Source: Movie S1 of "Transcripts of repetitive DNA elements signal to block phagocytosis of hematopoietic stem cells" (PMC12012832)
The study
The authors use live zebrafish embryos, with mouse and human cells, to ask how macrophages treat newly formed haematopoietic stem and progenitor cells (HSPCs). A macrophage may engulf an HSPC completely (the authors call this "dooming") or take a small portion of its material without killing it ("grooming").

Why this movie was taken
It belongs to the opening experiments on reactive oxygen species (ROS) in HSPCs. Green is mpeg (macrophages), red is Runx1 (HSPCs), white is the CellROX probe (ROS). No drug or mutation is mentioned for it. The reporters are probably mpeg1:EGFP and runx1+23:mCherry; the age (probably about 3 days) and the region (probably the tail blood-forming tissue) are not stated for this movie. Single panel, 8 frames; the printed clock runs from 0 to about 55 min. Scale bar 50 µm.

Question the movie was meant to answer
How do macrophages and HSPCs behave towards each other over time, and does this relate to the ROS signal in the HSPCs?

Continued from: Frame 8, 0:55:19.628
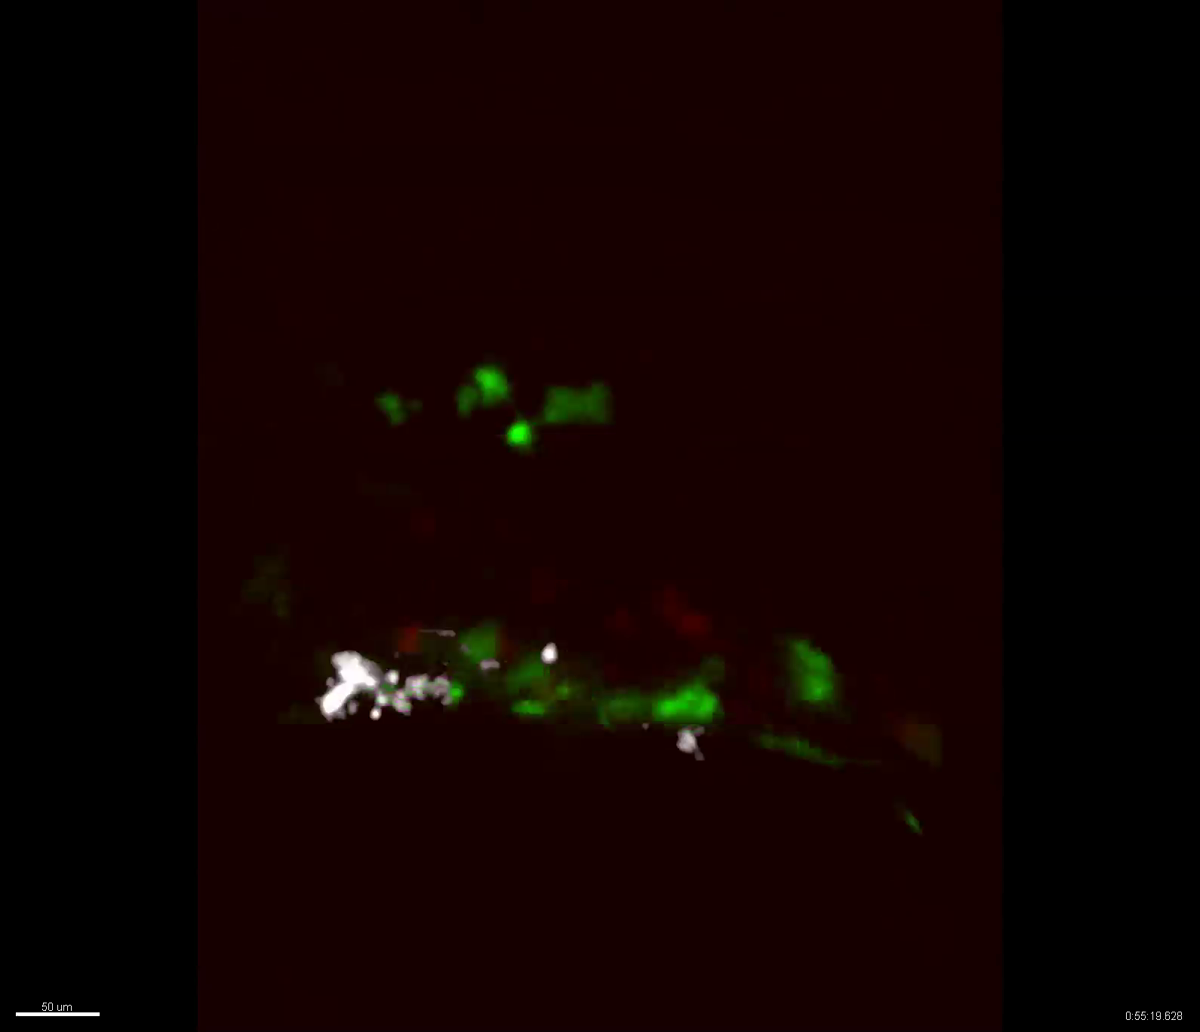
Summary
Macrophages move through a niche, probably the tail blood-forming tissue, where most HSPCs stay lodged but one moves to a macrophage. At 0:00, mpeg-positive macrophages form strips and clusters around a few bright Runx1 cells, and the strongest CellROX signal overlaps macrophages. From 0:07 to 0:39 the macrophages stretch, round up, separate and crawl. A ROS body at the cluster macrophage's edge seemed enclosed at 0:15, lay at its margin again at 0:23, and had nearly gone by 0:39. From 0:31 to 0:39 a macrophage closed on the brightest followed HSPC and their signals overlapped, as in surface probing or stacking in depth; the overlap receded at 0:47 and had gone by 0:55, so this HSPC probably survived. A second Runx1 cell moved toward the cluster macrophage from 0:23, touched it at 0:39, overlapped mpeg at 0:47 and was barely detectable at 0:55, a possible engulfment. CellROX spread along another macrophage from 0:39 to 0:55. In earlier work such contacts led to removal of stressed HSPCs or sparing after a small bite (PMC9524573); neither outcome was resolved here.

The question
Partly for behaviour, and not for ROS. Macrophages are mobile and most HSPCs comparatively stationary. One HSPC probably had a reversible contact: apart at 0:23, close at 0:31, overlapping at 0:39, separating from 0:47. A second apparently came to its macrophage at about 3 µm per minute and may have been taken up, but enclosure in depth is not shown. No transferred Runx1 fragment demonstrates grooming, although a bite could be missed at roughly 8-minute sampling. Neither followed HSPC showed obvious CellROX before contact. The movie's legend names a ROS-positive Runx1 cell interacting with macrophages; the oval body and the hollow in the cluster macrophage are the best candidates, each with only a trace of Runx1 signal that a bright probe, overlap and compression make uncertain. Elsewhere, inhibiting ROS reduced macrophage-HSPC interactions (PMC9524573), but with few contacts, drift, changing depth and steady fading of Runx1 and mpeg, this movie cannot establish that link.

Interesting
1. CellROX rises at one end of a strip-like macrophage at 0:39 to 0:47 and occupies most of it by 0:55, with little mpeg left in its track. This could be an oxidative burst, ingested material or macrophage death; probe aggregates are possible. In zebrafish lacking ifi30, ROS build-up in macrophages was accompanied by their death (PMC8302694). Confidence is moderate for the location and low for the cause. Test with faster three-dimensional imaging, a genetically encoded ROS sensor, a death dye and NADPH oxidase loss in macrophages.

2. One Runx1 cell travels about 75 µm in 24 minutes beyond tissue drift and ends overlapping the cluster macrophage, while other Runx1 cells stay put. HSPC crawling, slow flow and a macrophage-derived attractant are possible. Confidence is moderate for the track and low for engulfment. Test with faster optical sectioning and a pH-stable HSPC label.

3. One macrophage apparently travelled about 110 µm between 0:15 and 0:39, roughly 4 to 5 µm per minute after drift correction, mainly along the tissue axis. Vessel walls may guide it. Confidence is moderate, because its identity between frames is assumed. Test with an endothelial reporter and photoconverted macrophages.

4. The upper macrophage is one strip at 0:15, two joined masses at 0:23, and several pieces from 0:31; at 0:39 a small round body has separated from one piece, still tethered by thin processes, and it persists to 0:55. Division, fragmentation or separating cells would fit. Confidence is low. Test with macrophage nuclear and membrane reporters.

